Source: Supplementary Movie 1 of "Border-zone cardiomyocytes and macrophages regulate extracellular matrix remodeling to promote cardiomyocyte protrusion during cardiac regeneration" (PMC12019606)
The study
The authors injure the ventricle of adult zebrafish by touching the apex with a liquid nitrogen-cooled probe (cryoinjury), and study the heart muscle cells (cardiomyocytes) at the border of the injured tissue during regeneration.

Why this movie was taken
It is part of the basic live-imaging description of cardiomyocytes located cortically, near the heart surface, at the wound border. It shows a living 100 µm vibratome slice of a ventricle 10 days after cryoinjury, kept in culture medium containing 2,3-butanedione monoxime. No other treatment is stated. The fish carry Tg(myl7:LIFEACT-GFP), which labels F-actin in cardiomyocytes only; shown in greyscale, brighter means more signal. Single panel. The white line marks the apical wound surface, IA the injured area, and a yellow arrowhead the end of one cardiomyocyte protrusion. Confocal, 20× objective, 1.5 µm z-steps, one time point every 15 min for 12 h (clock printed, 00:00 to 12:00 h); the paper's time-lapses were drift-corrected. No scale bar is visible in the frames supplied.

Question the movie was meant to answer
What, if anything, do the ends of cortical cardiomyocytes at the wound border do over 12 h, and in which direction relative to the injured area?

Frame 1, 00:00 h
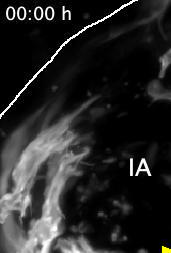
The zebrafish ventricle regrows lost muscle from surviving cardiomyocytes, which in earlier work were shown to partly dismantle their sarcomeres, re-enter the cell cycle and replace the injured tissue. Cryoinjury kills the muscle at the apex, leaving a region of debris, immune cells, fibroblasts and matrix that new muscle must occupy. LIFEACT-GFP reports F-actin only in cardiomyocytes, so the other cells are invisible here and the largely dark injured area is a territory without muscle, not an empty one. The scattered small bodies within it are probably remnants of dead cardiomyocytes, or small pieces of living ones crossing the imaged volume.

At 10 days, the surviving cardiomyocytes form actin-rich bundles that end at the border in an uneven, frayed edge. One cell sends a slender, tapering process beyond its neighbours, roughly parallel to the wound surface and into the injured area; shorter processes project from the deeper bundle. Dimmer muscle lies nearer the surface, and more lies across the gap.

Butanedione monoxime suppresses beating by inhibiting muscle myosin, so slow shape changes can be followed, although it may also dampen myosin-dependent motility. One frame cannot tell an advancing protrusion from a stable or retracting one; the next 12 hours test that.

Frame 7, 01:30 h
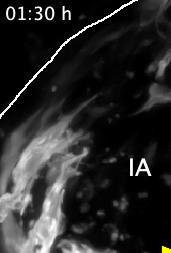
A cardiomyocyte on the far side of the gap has sent a new protrusion into the injured area. Its blunt end became a tapering process within the first 15 minutes, and the tip advanced more slowly until about 01:15, becoming very thin; by 01:30 its faintest tip is less distinct. The sudden start could partly be the cell settling into the imaged volume, but the continued advance favours real outgrowth, probably driven by actin polymerization at the tip and anchorage to the matrix. That it happens in butanedione monoxime shows extension does not need beating. Just above it, toward the wound surface, a second cardiomyocyte pushed out a broad, dimmer lobe from about 01:00.

The slender process on the opposite border thinned, reached briefly further as a faint tip at 01:00 and then fell back, so border cells are not advancing in step. The deeper bundle's short processes kept their reach, while its F-actin signal shifted along the shaft.

By 01:30 the dim muscle near the surface can be followed as a faint strand from one border to the other. The injured area is therefore not free of muscle along its surface, although cells at different depths could overlap to give this appearance.

Several small bodies in the injured area changed position or shape between time points. Those remnants may be carried by unlabelled phagocytes, which this reporter cannot show.

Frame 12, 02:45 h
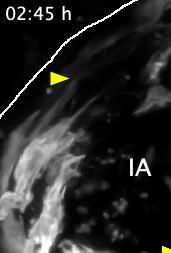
A cardiomyocyte close to the wound surface is now extending into the injured area, from the dimmer muscle outside the bright bundle. Its end was diffuse until about 02:00; from 02:15 the arrowhead follows it, and by 02:45 a narrow process reaches clearly further along the surface, with most of the marked advance in the last 15 minutes. It runs parallel to the wound surface and along the deeper side of the dim muscle strand that appears to span the gap there. That strand may guide it, as could aligned matrix or epicardial cells, which are unlabelled here. Its low signal may reflect sparse F-actin or depth in the slice, so the exact tip is uncertain.

Its neighbour's slender process still holds its reach. The first protrusion across the gap briefly recovered some length at 01:45, without passing its 01:15 reach, then lost its thinnest end and is now shorter and blunter, probably because the tip failed to anchor. The second cardiomyocyte beside it, nearer the surface, has meanwhile edged its broad end inward, so the two differ within one border.

The deeper bundle's actin-rich, knobbed tip became pointed and shifted slightly back, suggesting local actin turnover rather than migration.

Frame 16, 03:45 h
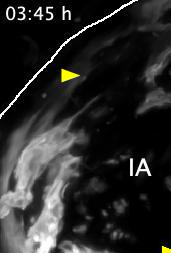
The cardiomyocyte near the wound surface keeps extending into the injured area, parallel to the surface, so its earlier advance was not a brief flicker. Its tip gained little until 03:30, then moved further by 03:45, again most of the gain in one 15-minute step. Before that step, LIFEACT-GFP concentrated in a blunt end at 03:15, then spread along a continuous, slender process by 03:30. This probably reflects F-actin building up at the leading end before it pushes on, though movement through the imaged depth could also change the brightness. By 03:45 the distal shaft is dim and only a small spot marks the tip, so its exact reach is uncertain.

The neighbour's slender process still holds its reach. Across the gap, the first protrusion stays short and has drawn back a little more, while the second cardiomyocyte beside it keeps edging its broad, bright end inward. The deeper bundle's pointed end has blunted and drawn back slightly, in keeping with local actin turnover. Advance therefore remains a property of individual cells, not of the whole border.

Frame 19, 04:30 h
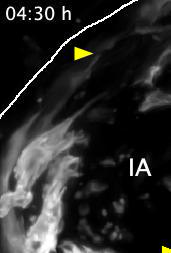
The cardiomyocyte near the wound surface is still extending into the injured area, now gaining ground at every time point, with its largest step between 04:00 and 04:15. That step came without a build-up of F-actin at the tip like the one at 03:15, so such a build-up is not required for advance. At 04:15 a short spike projects from a broad shoulder of the cell, and by 04:30 it has lengthened into a slender process. The dim, broad part behind has also become more distinct further forward, suggesting that the cell body follows its leading process, although a shift in depth could contribute. The tip lies along dim muscle extending from the opposite border, whose link to this border is becoming fainter; contact cannot be resolved.

The neighbour's slender process, which had so far made only a brief faint reach at 01:00, reached further at 04:00, faded at 04:15 and was long again at 04:30. Its faint end may be probing or moving through the imaged depth. The cardiomyocyte across the gap that had been edging inward sent out a thin process toward it in the last 15 minutes, while the blunt protrusion beside that cell barely changed. Cells on both borders can therefore extend inward, still without synchrony.

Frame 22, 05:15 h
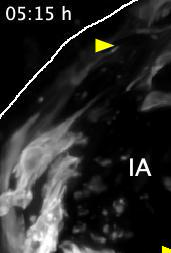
The cardiomyocyte near the wound surface keeps pushing its leading process into the injured area, in two steps. Its tip moved clearly forward by 04:45, barely gained by 05:00 while F-actin gathered there as a small bright spot, then advanced again by 05:15 with a short actin-rich rod at its end. This fits the earlier idea that actin builds up at the tip before it pushes on. The broad part behind has also lengthened forward. The tip now lies beside, on the deeper side of, where the dim muscle from the opposite border was; that muscle has faded, so contact remains unresolved.

Across the gap, the newly sent thin process proved persistent: it lengthened until 05:00, then drew back slightly as its tip became brighter and blunter. F-actin in its cell meanwhile spread out from a compact bright patch, perhaps as the cell reshapes. This process and the opposing slender one point roughly toward each other but do not visibly meet; the slender one's faint end again only fluctuated.

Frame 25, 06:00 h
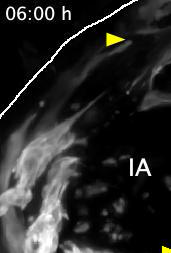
The cardiomyocyte near the wound surface keeps lengthening across the injured area, and its tip repeats the earlier pattern of actin build-up before a push. The tip barely gained by 05:30, while its short actin-rich rod lengthened. By 05:45 it had moved moderately forward and F-actin was gathered in a compact knob. It then made its largest step by 06:00, when the knob gave way to a longer, blunt-ended process joined to the cell by a now continuous shaft. The knob is probably a site of actin assembly or adhesion, with shaft actin reinforced behind it. The tip now lies close to a muscle strand from the opposite border, on its deeper side, without visible contact.

Across the gap, the thin process lost signal in its outer part at 05:45, leaving a separate bright spot near its former tip, then nearly reached that spot again by 06:00. A tip anchored while the shaft thinned and refilled would explain this, as would a shift in depth. The opposing slender process gained no lasting reach.

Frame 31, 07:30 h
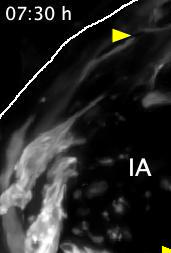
The cardiomyocyte near the wound surface has slowed and is consolidating its process more than lengthening it. Its blunt, F-actin-filled tip gained almost nothing until 06:45, when the end was rounded and slightly thick. It then edged forward, tapering by 07:30, but the whole gain is small compared with its advance before 06:00. Behind it, F-actin sharpened into a narrow, continuous cable, with a second strand on the surface side that was faint from about 06:15 and distinct by 07:15. The cable is probably bundled actin that stabilizes new length; the second strand could belong to the same cell or be part of the dim surface muscle becoming visible again. The remaining gap between the tip and the opposite muscle strand is narrow, still without visible contact.

Across the gap, the thin process failed. Its knobbed tip drew back from 06:30, curled at 06:45, and by 07:15 no distinct process remained; its neighbour's pointed end also rounded up. The earlier anchored-tip reading held only briefly: adhesion was probably lost, although drift out of depth remains possible. A faint new process is already visible in the same place at 07:30, so the cell did not stay withdrawn. The opposing slender process kept its reach, so persistence differs between cells.

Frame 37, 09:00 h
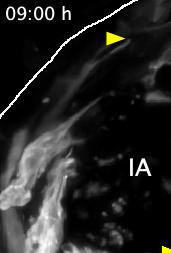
The cardiomyocyte near the wound surface has stopped advancing and is holding the ground it gained. Its fine tapering end drew back by 07:45, cancelling the last small gain, and the tip then only fluctuated, becoming slightly hooked after 08:30 while the shaft stayed continuous but narrowed. Protrusion and retraction are probably balanced there, with the bundled shaft still anchored; slow decline of the slice could also contribute. The opposite muscle strand has faded, and contact is still not visible.

Across the gap, the renewed thin process lengthened toward the opposing slender one. At 08:00 the two came closest, with a small F-actin-positive body lying between their ends. This body could be a detached fragment or the slender process's own faintly connected tip; a dark gap still separates it from the bright shaft. The far process shortened by 08:15, reappeared as a short curved branch at 08:30, and by 09:00 had collapsed into blunt, F-actin-rich lobes. The earlier failure therefore did not end its capacity to protrude; stable adhesion is probably what it lacks, though depth shifts may exaggerate the changes. The slender shaft kept its reach, with the small body remaining just ahead of it, and the deeper bundle shows a fine new spike only at 09:00.

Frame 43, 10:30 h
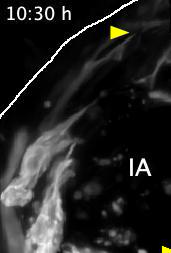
The cardiomyocyte near the wound surface is pushing forward again, so its halt was a pause rather than the end of its outgrowth, and decline of the slice is a less likely cause. Its tip barely moved until 09:30, advanced as a thin taper to its furthest reach at 10:00 to 10:15, then lost part of the gain by 10:30, when a triangular side lobe appeared just behind it on the deeper side. The lobe may be a new actin-driven branch taking over as the tip weakens, though another cell entering the imaged depth could look similar. The opposite surface strand is brighter again, without resolvable contact.

Across the gap, the blunt lobes gave way to a forked process by 09:15. It shortened and thickened around 09:45 but persisted, extending again by 10:30, probably with better anchorage.

The deeper bundle's spike has lengthened and become a continuous actin cable reaching its neighbour's short process; overlap cannot be told from contact. The small body ahead of the long slender process became joined to its end as a knob by 09:15, drew back slightly by 09:30 and then stayed in place. The shaft just behind it is dimmer at 10:30, which could be less F-actin or a shift in depth rather than retraction.

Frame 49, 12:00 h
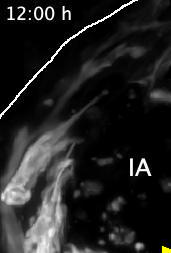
The cardiomyocyte near the wound surface has shifted its lead from the old tip to a new branch. The deeper side lobe extended fastest by 10:45 and became an F-actin-knobbed branch by 11:00. The old fine taper did not vanish at once: it drew back as the branch grew, was still a distinct spike at 11:30, and by 12:00 ends about where the tip had been at 06:00. The branch therefore passed the retreating tip, but only approaches the furthest reach that tip had made around 10:00. Both arise from one shaft, which favours a branch taking over, although a separate overlapping cell is not excluded. After 11:00 the branch only edged forward; its end broadened by 11:30, compacted into a bright knob at 11:45 and was a diffuse bulb by 12:00. That end is probably remodelling actin and adhesion, though it could also be leaving focus.

On its surface side, a dim strand has appeared continuous with muscle from the opposite border since 11:00, much as one did early on, but overlap could look like contact.

The slender process is continuous up to its small terminal knob, so its dimming at 10:30 was a gap in signal along a persistent shaft. The process across the gap has straightened and kept its reach. The deeper bundle's short processes, in contrast, now end further back than at the start.

Over 12 h, border cells nearest the surface extend inward individually, by extension, retraction and branch replacement, while deeper ends draw back.

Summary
Zebrafish regrow ventricular muscle from surviving cardiomyocytes, which must enter tissue largely cleared of muscle by the injury. In this slice, border cardiomyocytes send F-actin-containing processes into that territory individually, even in butanedione monoxime.

The clearest case is a cell near the wound surface. Its end was diffuse until about 02:00, then extended parallel to the surface, with large steps between 04:00 and 06:00. From 06:00 to 07:30 it slowed while shaft actin sharpened into a cable, and by 09:00 it had paused. It resumed after 09:30 and reached furthest at about 10:00. The tip then drew back to its 06:00 reach, while a side branch that appeared at 10:30 took over the lead by 11:00.

Neighbours differed. One slender process persisted throughout with little net gain. Across the gap, one protrusion grew within an hour and then shortened, while a second cell edged inward from 01:00, sent out a thin process that collapsed by 07:15 and again by 09:00, then regrew one that persisted. The deeper bundle's ends drew back overall. Persistence of a protrusion therefore probably depends on stable anchorage.

The territory is not wholly without muscle. A dim strand near the surface appeared continuous between the borders from about 01:30 to 04:00, thinned in the middle by 05:00 as the followed cell advanced along its deeper side, and appeared continuous again from 11:00. In a single view, overlap at different depths could look like a bridge, so joining is neither shown nor excluded. The opposing processes deeper in came close at 08:00 without visibly meeting.

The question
Ends of cortical cardiomyocytes protrude into the injured area, and the followed cell extends along the wound surface toward the opposite border. Its tip is far ahead of its 03:45 position at 05:15 and further on at 09:00. By 12:00 the old tip has returned to about its 06:00 reach, while the branch lies beyond the 09:00 position but short of the furthest reach at 10:00. Advance is intermittent and includes retraction, with a clear net gain.

The movie answers clearly for this cell, but only partly for the border as a whole. The slender neighbour mostly holds its reach, and processes across the gap turn over. The deeper bundle's foremost end moved the other way, away from the injured area, by roughly a quarter of the distance the followed tip had advanced between 04:00 and 10:00. Inward advance is therefore clearest near the surface. The broad part behind the leading tip moved forward by 05:15, but movement of a whole cell is not established. One slice, depth shifts and the myosin inhibitor limit generalization.

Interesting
1. Tip F-actin gathered before some advances (03:15, 05:00, 05:45), which could be a cycle of adhesion and polymerization. However, the large steps between 04:00 and 04:45 had no such build-up, and the bright knob at 11:45 was followed by little gain. Confidence is low, because 15-minute sampling and depth could also mimic it. Test with faster volumetric imaging of F-actin and an adhesion marker, plus Arp2/3 or formin inhibition.

2. A side branch took over from the leading tip between 10:30 and 11:00, while the old tip retracted as a distinct spike rather than disappearing. Branching may let a cell choose better-anchored routes. Confidence is moderate, since a second cell could overlap. Test with mosaic membrane labelling and labelled matrix, fibroblasts and epicardium.

3. The bright bundle's end away from the gap changed from ragged, with trailing spikes at 00:00, to a compact rounded lobe by 09:00. The outermost dim muscle's pointed end also drew back between 05:15 and 09:00. Cells may release old attachments while neighbours protrude, or the slice may be relaxing or damaged by cutting. Confidence is low. Test with junction and nuclear reporters in single cells, viability dyes, and slices of uninjured ventricle.

